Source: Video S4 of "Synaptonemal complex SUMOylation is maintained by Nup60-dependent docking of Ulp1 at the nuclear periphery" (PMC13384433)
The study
The authors use diploid SK1 Saccharomyces cerevisiae in sporulation medium (SPM) to study how nuclear pore proteins, SUMO enzymes and the Polo-like kinase Cdc5 act in meiosis.

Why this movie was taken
To follow the SUMO protease Ulp1 when Cdc5 is expressed in cells arrested in prophase I (ndt80 deletion). Copper sulphate (50 µM) at 5 h in SPM induces either wild-type or kinase-dead Cdc5; the file does not say which. Green should be Ulp1-GFP and magenta the histone Htb1-mCherry, which marks the nucleus. Single panel, one cell, in a microfluidic chamber at 30°C; deconvolved widefield imaging, shown as a projection or single slice. Images were taken every 15 min; 24 frames, no clock seen in the two frames supplied. Scale bar 2 µm.

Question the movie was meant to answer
Where is Ulp1 relative to the nucleus over time, and does its distribution change or stay the same?

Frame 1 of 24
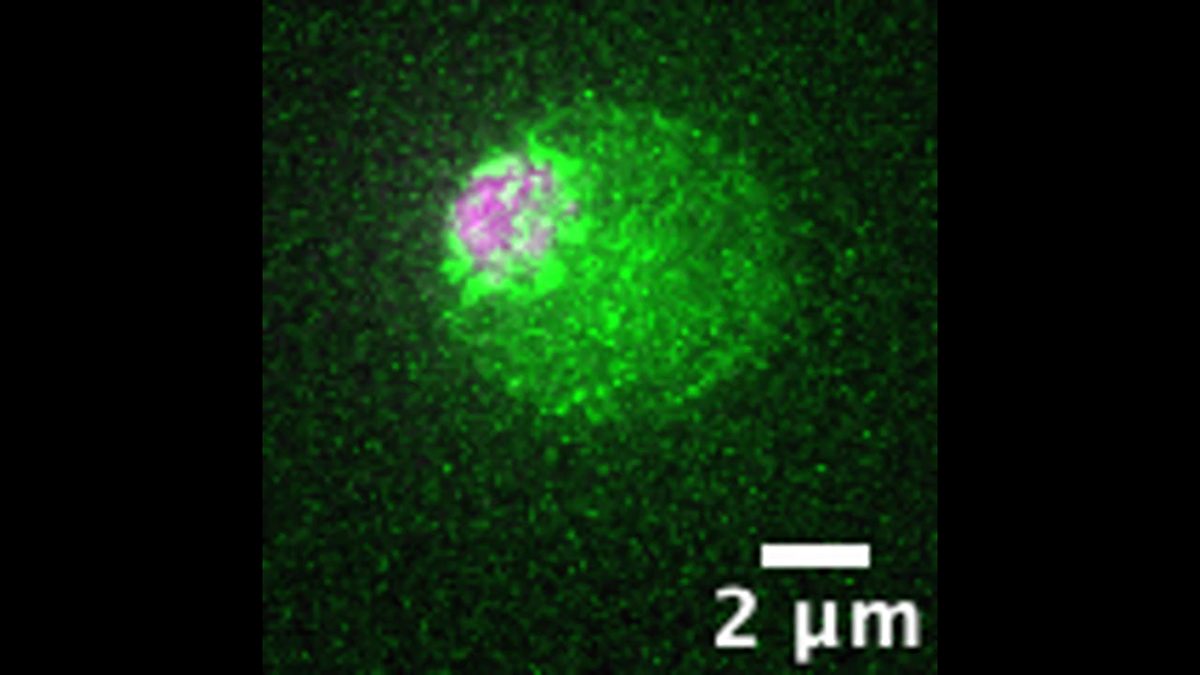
The cell is a diploid yeast held in meiotic prophase I, with Ulp1 concentrated around a single undivided nucleus. Ulp1 is the protease that matures SUMO and removes it from proteins. In other work on yeast, karyopherins tether it to nuclear pores, which also requires Nup60, Nup84, Esc1 and Mlp1/2 [PMC3216068]; this limits the substrates it can reach. Ndt80 normally switches on Cdc5 and other genes for leaving pachytene; without Ndt80 the cell stalls, so copper-induced Cdc5 tests what this kinase alone can do. In the same kind of arrest, wild-type Cdc5 shifted the basket protein Nup60 into the nucleoplasm and kinase-dead Cdc5 did not [PMC9754704], so active Cdc5 could plausibly loosen Ulp1. The version here is unknown.

Htb1 marks one chromatin mass about 2.5 by 2.1 µm, near the edge of a cell roughly 6.5-7 µm across, as expected if neither meiotic division has occurred. Ulp1 forms an uneven, patchy rim around it, consistent with clustered pores, and is weakest toward the cell edge. Some Ulp1 signal overlaps the chromatin, which could be nucleoplasmic protein or envelope lying above or below it. Weaker signal fills the cytoplasm, perhaps soluble Ulp1 plus autofluorescence. This perinuclear enrichment is the baseline; whether Cdc5 has already accumulated cannot be seen.

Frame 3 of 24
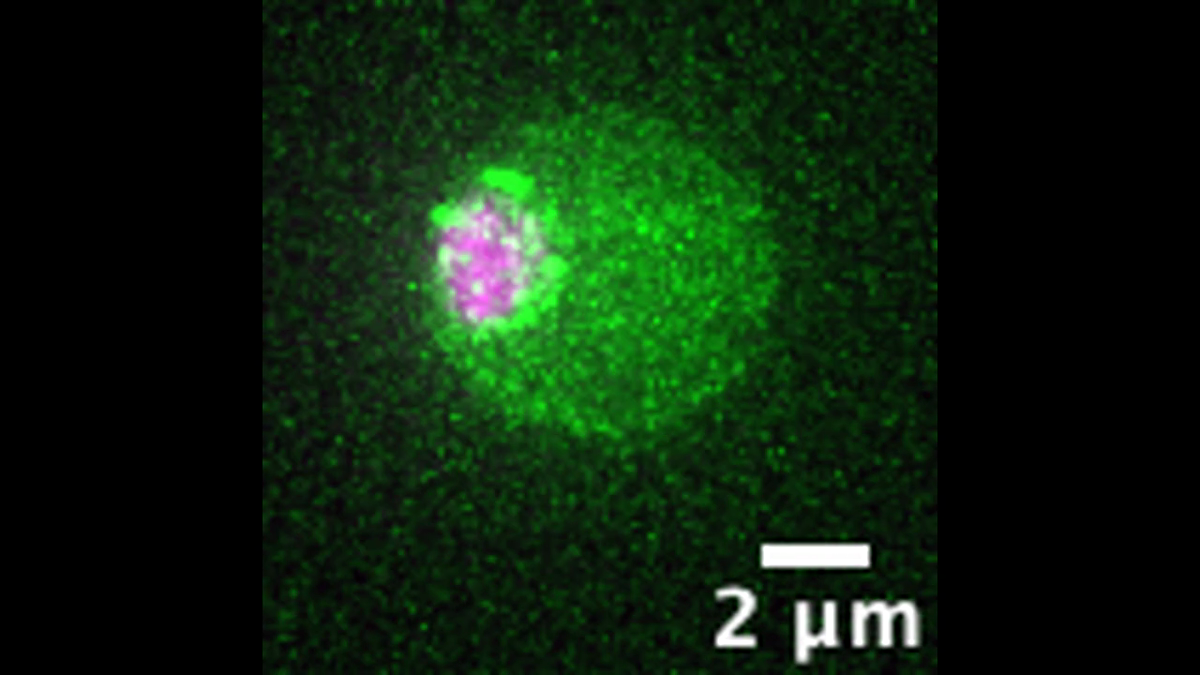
The cell stays in prophase I with its chromatin undivided, and most concentrated Ulp1 remains at the nuclear periphery over these nominal 30 minutes. The nucleus itself is mobile: relative to the cell, the Htb1 mass slides about 0.8 µm along the cell edge and stretches into an oval, then becomes more compact again and slips slightly back. In other work, actin-driven movement of telomeres deforms the prophase nucleus [PMC8656277]. That probably contributes here, although rotation or a change of focus could also alter the outline.

Ulp1 follows the nucleus, as expected if it is held at pores. Its rim is fairly complete at the midpoint, including the side facing the cell edge, then breaks into two bright patches at one end of the nucleus and further clumps along the interior face and opposite end. The cell-edge side is again the weaker part, so the earlier interior bias is eased at the midpoint but not abolished. Pores moving and clustering within the envelope could redistribute Ulp1 this way without releasing it. The cytoplasmic signal does not rise, giving no evidence yet of Ulp1 release by Cdc5.

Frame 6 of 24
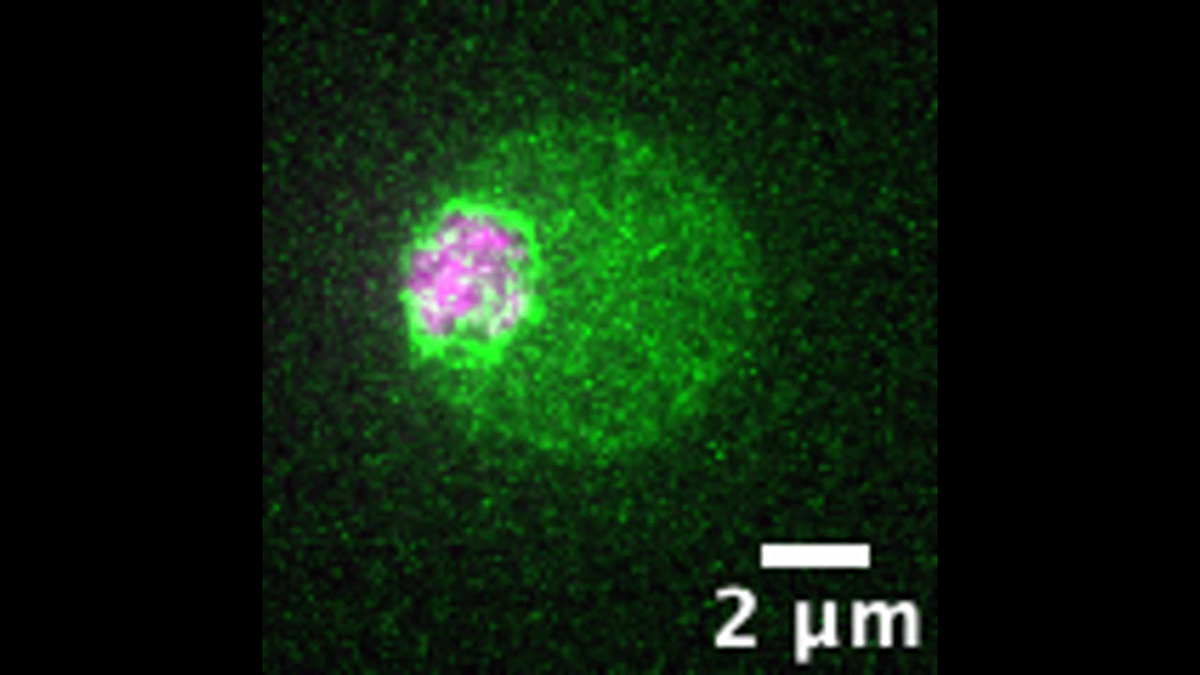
Ulp1 stays at the nuclear periphery for another nominal 45 minutes while its arrangement there keeps changing, which favours moving, clustering pores over release. The two patches at one end of the nucleus give way to separate clumps along its interior face and ends, then to a broken arc. Ulp1 now forms a thinner, more continuous rim, weakest where the nucleus meets the cell edge. Pore clusters may have dispersed, though nuclear rotation or a different focal plane could also make the rim look more complete.

The nucleus is still being deformed: Htb1 chromatin lengthens, tapers to a narrow tip, then rounds up again, as expected if cytoskeletal forces pull on it intermittently. It remains a single mass, so the prophase arrest holds. A small Htb1-poor zone inside the Ulp1 rim could be nucleolus or simply a gap between chromosomes. The cytoplasmic Ulp1 signal does not rise, so any Cdc5 present has not visibly detached Ulp1.

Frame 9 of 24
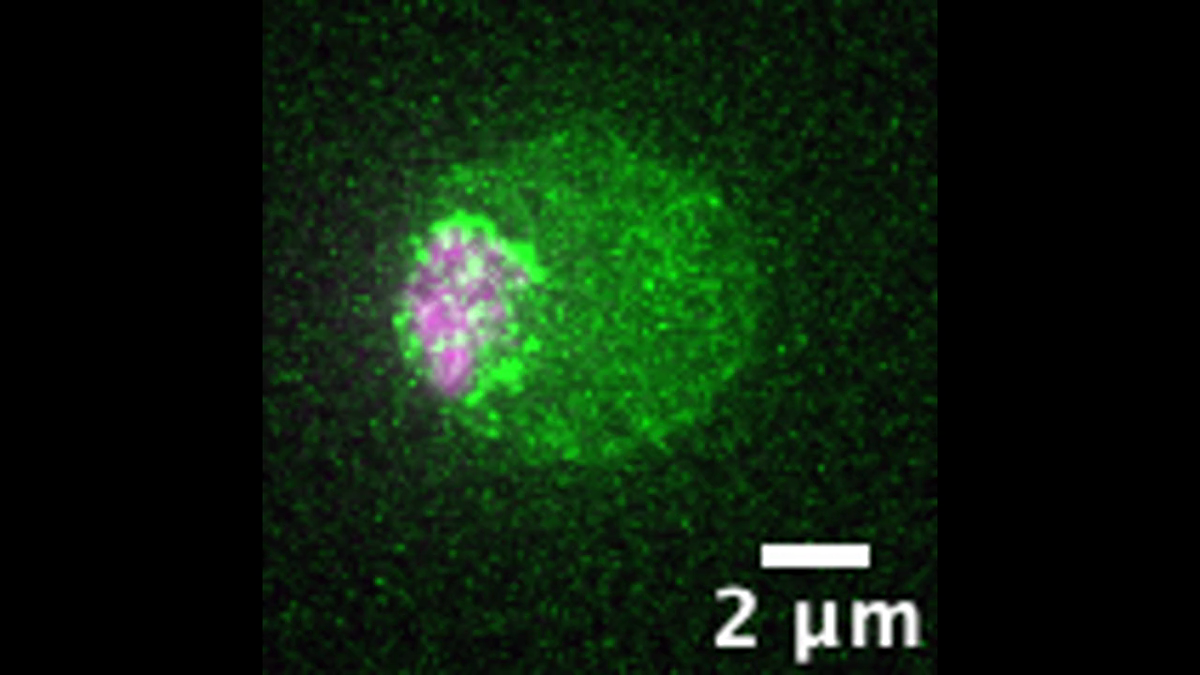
The nucleus is again being reshaped in the arrested cell, and Ulp1 regroups along its envelope without clearly leaving it over this nominal 45 minutes. The thin rim soon breaks into patches, then an arc on the interior face and a patch at one end. It finally becomes a cap at the opposite end, with a short extension onto the interior face, and a looser cluster near the tapered tip of the chromatin. So the more continuous rim was transient, and renewed pore clustering is the simplest reading, although nuclear rotation or focus could contribute.

Htb1 chromatin stays in one mass but shifts toward the cell edge and lengthens, leaving a chromatin-poor zone between it and the Ulp1 near the tip. That zone may be nucleolus. In other work, the envelope beside the nucleolus lacks the basket proteins Mlp1/2 and Ulp1, which might explain the weak stretch of interior rim. Cytoplasmic Ulp1 still shows no clear rise, so wholesale release remains unsupported.

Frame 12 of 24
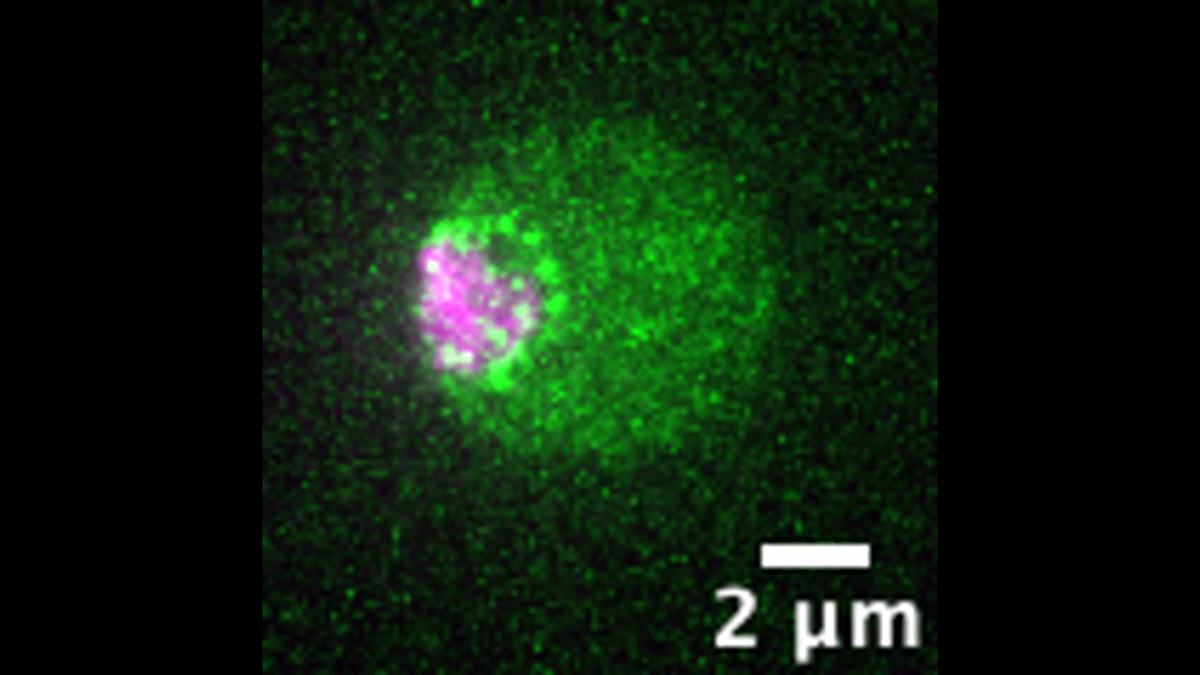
Ulp1 keeps redistributing around the arrested nucleus over this nominal 45 minutes, passing from a broken rim to a thick crescent at one end and then to a sparser row of separate spots. The crescent forms and is lost within single 15-minute steps, so it is not a stable pole. Pore clusters moving in the envelope, or nuclear rotation bringing a dense patch into profile, could explain this. The final rim looks thinner, but without a clear cytoplasmic rise this does not establish release.

Htb1 chromatin rounds up from its tapered shape, then becomes indented on its interior side while staying in one mass. The indentation leaves a pocket low in both Htb1 and Ulp1, with Ulp1 spots along its outer edge, so the pocket probably lies inside the nucleus and may be nucleolus. If so, those spots weaken my earlier suggestion that the nucleolus explained the weak rim, although they could lie above or below it.

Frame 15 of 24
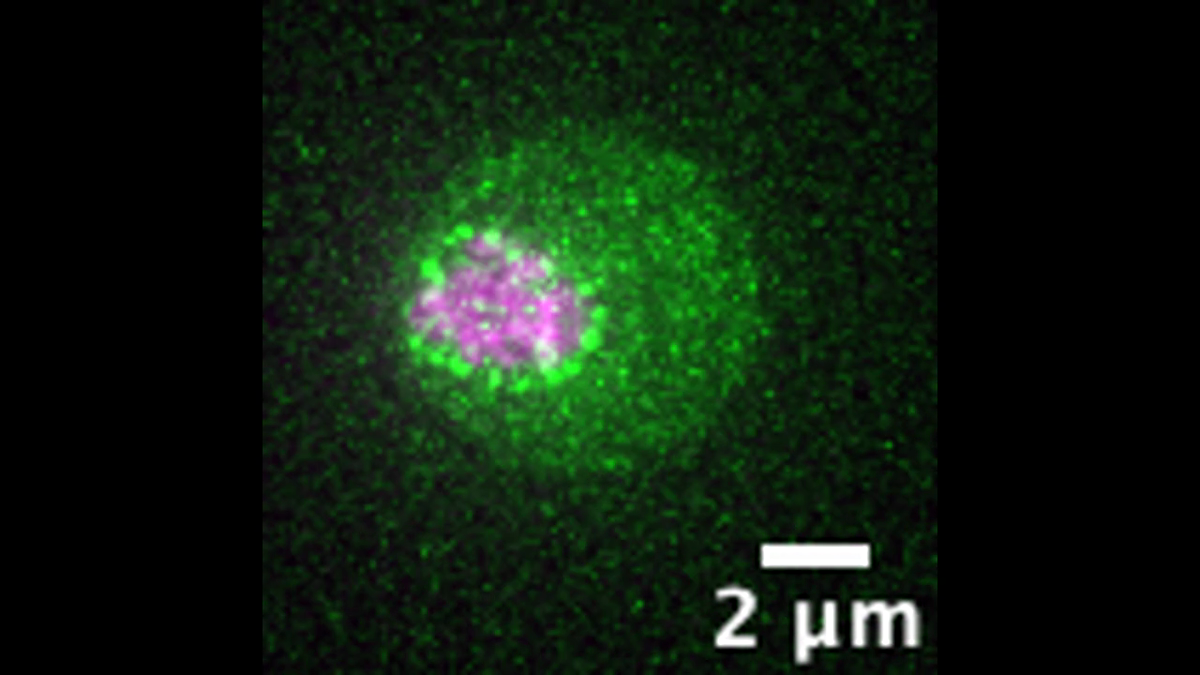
Ulp1 remains bound around the arrested nucleus but again changes its grouping, and the sparse rim of the last note proves reversible. Within one nominal 15-minute step, its spots give way to a thick, nearly continuous band on the interior face. That band then breaks into clumps, and finally Ulp1 forms small, fairly evenly spaced puncta around most of the nucleus, including beside the cell edge. Regaining a dense band so quickly argues against lasting loss from pores. Pore clusters probably merge and disperse, though rotation could bring a dense patch into profile, and deconvolution can sharpen a rim into spots. Cytoplasmic Ulp1 shows no clear rise.

The Htb1 mass stays single while the nucleus is reshaped, ending as an oval extending toward the cell interior. Midway, a narrow chromatin projection reaches the Ulp1 rim across an Htb1-poor pocket, supporting that pocket being intranuclear. The projection could be a telomere-led chromosome being pulled or rDNA crossing the nucleolus; the pocket then largely fills, so its identity stays open.

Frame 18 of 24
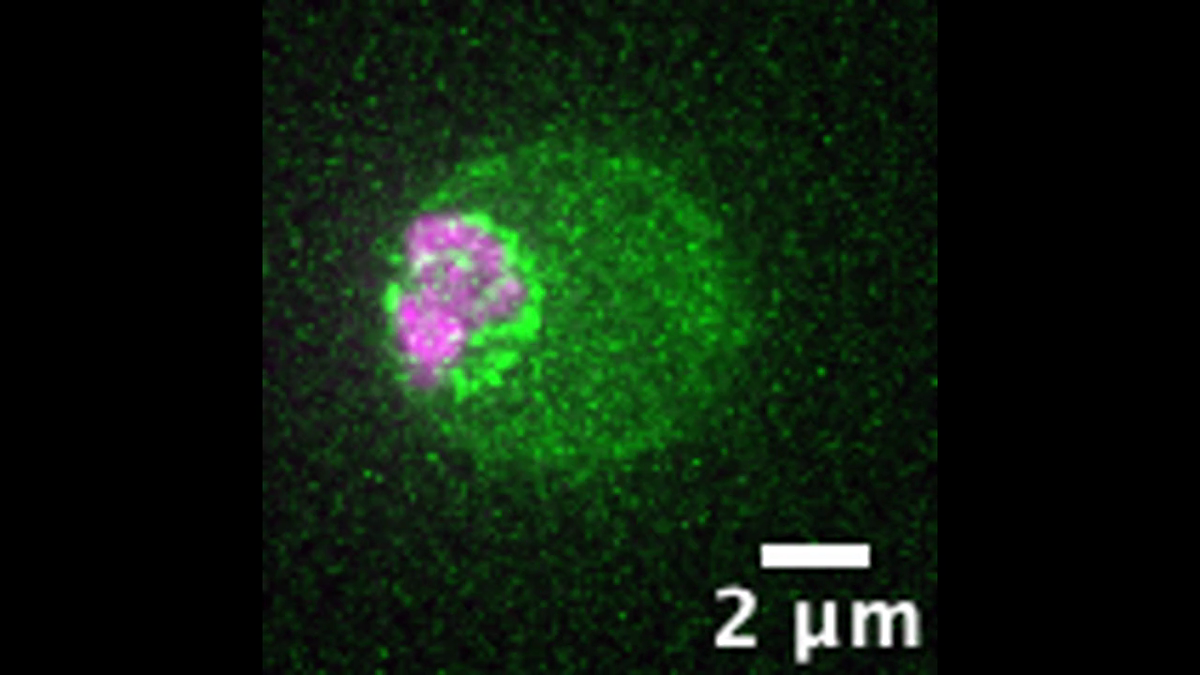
Ulp1 goes through another round of regrouping at the envelope of the arrested nucleus and ends strongly perinuclear, which again argues against lasting release. Its even puncta coarsen into a few separate clumps, spread into a broken rim, and then join as a thick band along the interior face. Merging pore clusters probably contribute, though nuclear rotation could bring a dense patch into profile. Cytoplasmic Ulp1 shows no clear rise.

The nucleus flattens along the cell edge, and its Htb1 chromatin becomes unevenly packed: a compact, dense lobe stays joined to a larger, looser one. Uneven forces on chromosomes or overlap in depth could produce this; with the lobes connected and Ndt80 absent, it is not evidence of division. Between the lobes, Ulp1 lines the chromatin indentation and also forms patches farther out. These may be two parts of an envelope curving around a chromatin-poor, possibly nucleolar pocket, or an infolded envelope; without a nucleolar or membrane marker, the movie cannot distinguish them.

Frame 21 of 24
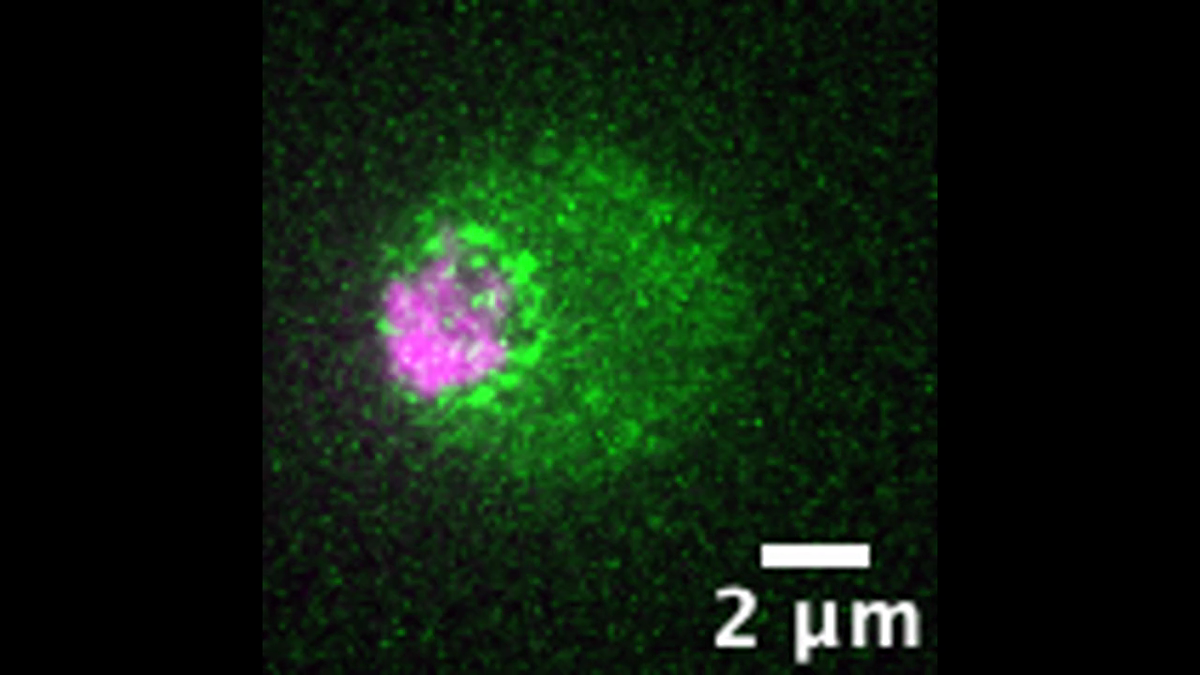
Ulp1 now outlines an envelope standing well clear of the chromatin, so the Htb1-poor region is probably inside the nucleus. Within one nominal 15-minute step, the two connected lobes become a compact, round Htb1 mass, with no sign that they were dividing. A nearly continuous Ulp1 arc lies roughly half a micrometre beyond it on the interior face. This favours an intranuclear, perhaps nucleolar, crescent over the infolded envelope I considered. If it is nucleolus, Ulp1 borders it here, further weakening my idea that the nucleolus excludes Ulp1.

Ulp1 then gathers into a thick cap over one end as the chromatin spreads and becomes uneven, and finally breaks into separate clumps along the interior face, while the side facing the cell edge carries little. At the same time a thin spike of chromatin crosses the Htb1-poor zone toward the rim, resembling the earlier projection and again suggesting a chromosome or rDNA crossing it. Moving pore clusters or nuclear rotation could again account for the Ulp1 pattern. Cytoplasmic Ulp1 does not measurably brighten and the rim stays about twice as bright as the nearby cytoplasm, so the clumping is not evidence of release.

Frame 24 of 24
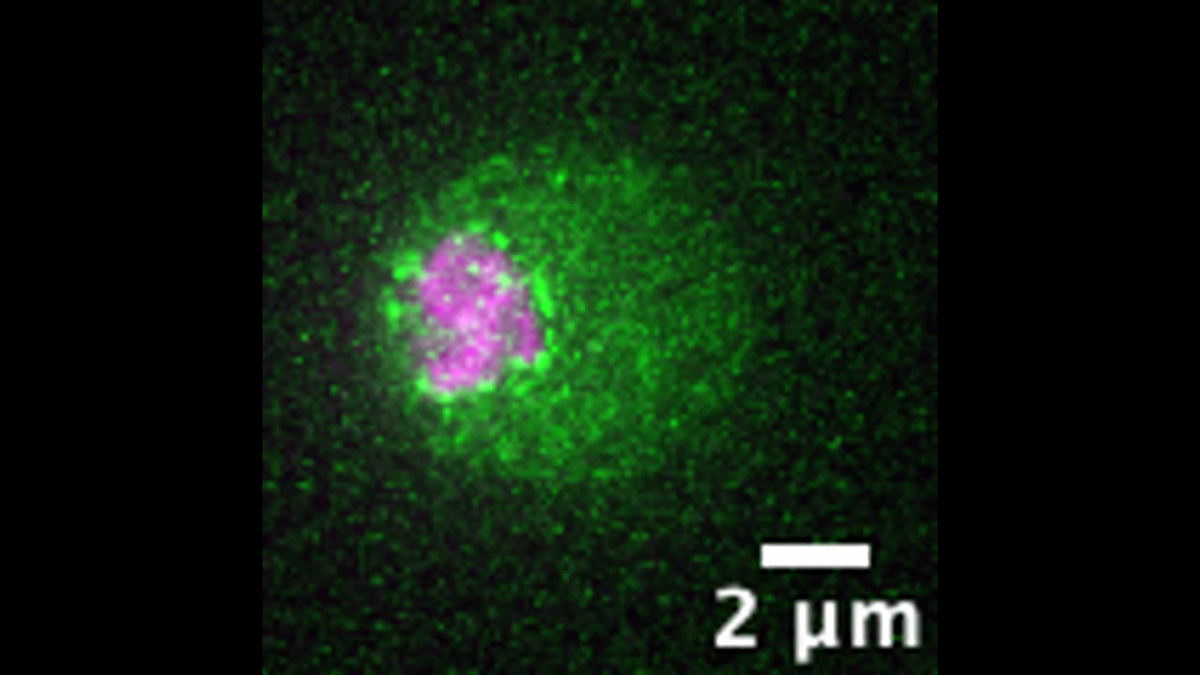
Ulp1 stays at the envelope of the arrested nucleus to the end, though its rim is now thin and sparse. The interior clumps resolve into a narrow arc, then a beaded rim, and finally a short segment on the interior face with patches at the ends and beside the cell edge. The Htb1 chromatin becomes two joined lobes, then irregular, then a single notched oval, so no division occurs over a nominal 5¾ hours. The Htb1-poor zone shifts from the interior face to one end, then apparently to the cell-edge side, which strengthens the case for nuclear rotation, although chromosome movement could contribute.

The rim dips to about 1.8 times the nearby cytoplasm as the narrow arc forms, then returns to about twice, as through most of the movie. Rim and cytoplasm have each lost roughly a quarter of their signal since the start, and the surroundings have dimmed too, so bleaching explains the fainter rim more simply than release, which would lower the rim relative to the cytoplasm. A small loss could still hide in this noise, and clipped bright patches at the start could mask some decline. The movie shows continual redistribution with perinuclear Ulp1 retained; without the Cdc5 version, it cannot by itself assign that to the kinase.

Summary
In other work, karyopherins and nuclear-basket proteins hold the SUMO protease Ulp1 at nuclear pores, limiting which SUMO-conjugated proteins it reaches. Without Ndt80 the cell stalls in prophase I, so induced Cdc5 can be tested before the divisions. Here Htb1 chromatin stays one connected mass for the nominal 345 minutes, consistent with that arrest, and the nucleus remains near the cell edge.

Ulp1 starts as a thick, patchy rim (0 min), forms a more continuous one (75 min), thins to separate spots (165 min), and regains a thick interior band (255 min). By 345 min it forms a sparse, broken rim. Through all of this the rim stays about twice as bright as the nearby cytoplasm, dipping only briefly (315 min). Both fade together by roughly a quarter, as bleaching would produce, so there is no sign of lasting release. Moving pore clusters and nuclear rotation probably contribute to the changing pattern. The chromatin repeatedly lengthens, indents and rounds up, plausibly because cytoskeletal forces pull on telomeres.

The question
The movie answers it for this cell: Ulp1 is mainly perinuclear throughout, with weaker signal over the chromatin and in the cytoplasm. Its compartment persists, but its arrangement along the envelope changes repeatedly: a patchy rim in frame 1, a fuller rim in frame 6, spots in frame 12, a thick band with patches in frame 18, and short segments in frame 24. The side facing the cell edge is usually weakest. In the companion movie another cell with an undivided nucleus loses most of its Ulp1 rim between about frames 7 and 10 (nominal 90 to 135 min) and regains only weak segments, so loss would have been visible here. In similar arrested cells, wild-type but not kinase-dead Cdc5 displaced Nup60 [PMC9754704], a protein Ulp1 needs at pores [PMC3216068]. The likeliest reading is therefore kinase-dead Cdc5 here and wild-type Cdc5 in the companion, but neither file says so and each contributes few cells.

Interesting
First, Ulp1 changes between clumps, spots and bands within 15-minute steps. Pores may cluster and disperse, or dense patches may rotate into profile. I am confident of the changing pattern, but not its cause. Rapid three-dimensional imaging with a scaffold nucleoporin, with and without actin disruption, would help separate these.

Second, a pocket low in Htb1 lies inside the Ulp1 outline (frame 12, clearest in frame 19) and shifts position. It is probably intranuclear and possibly nucleolar. If so, Ulp1 may border the nucleolus in meiotic prophase more than the mitotic pattern predicts. Confidence is low; nucleolar and envelope markers would test it.

Third, the chromatin outline slowly enlarges, from about 4.3 µm² in the first four frames to about 5.5 µm² in the last four, without becoming lastingly more elongated. The companion cell shows a similar relative increase despite losing its Ulp1 rim, so enlargement probably does not depend on that loss. Nuclear growth or looser chromosome packing during long arrest could explain it, as could flattening or focus. Three-dimensional volumes with uninduced cells would test this.

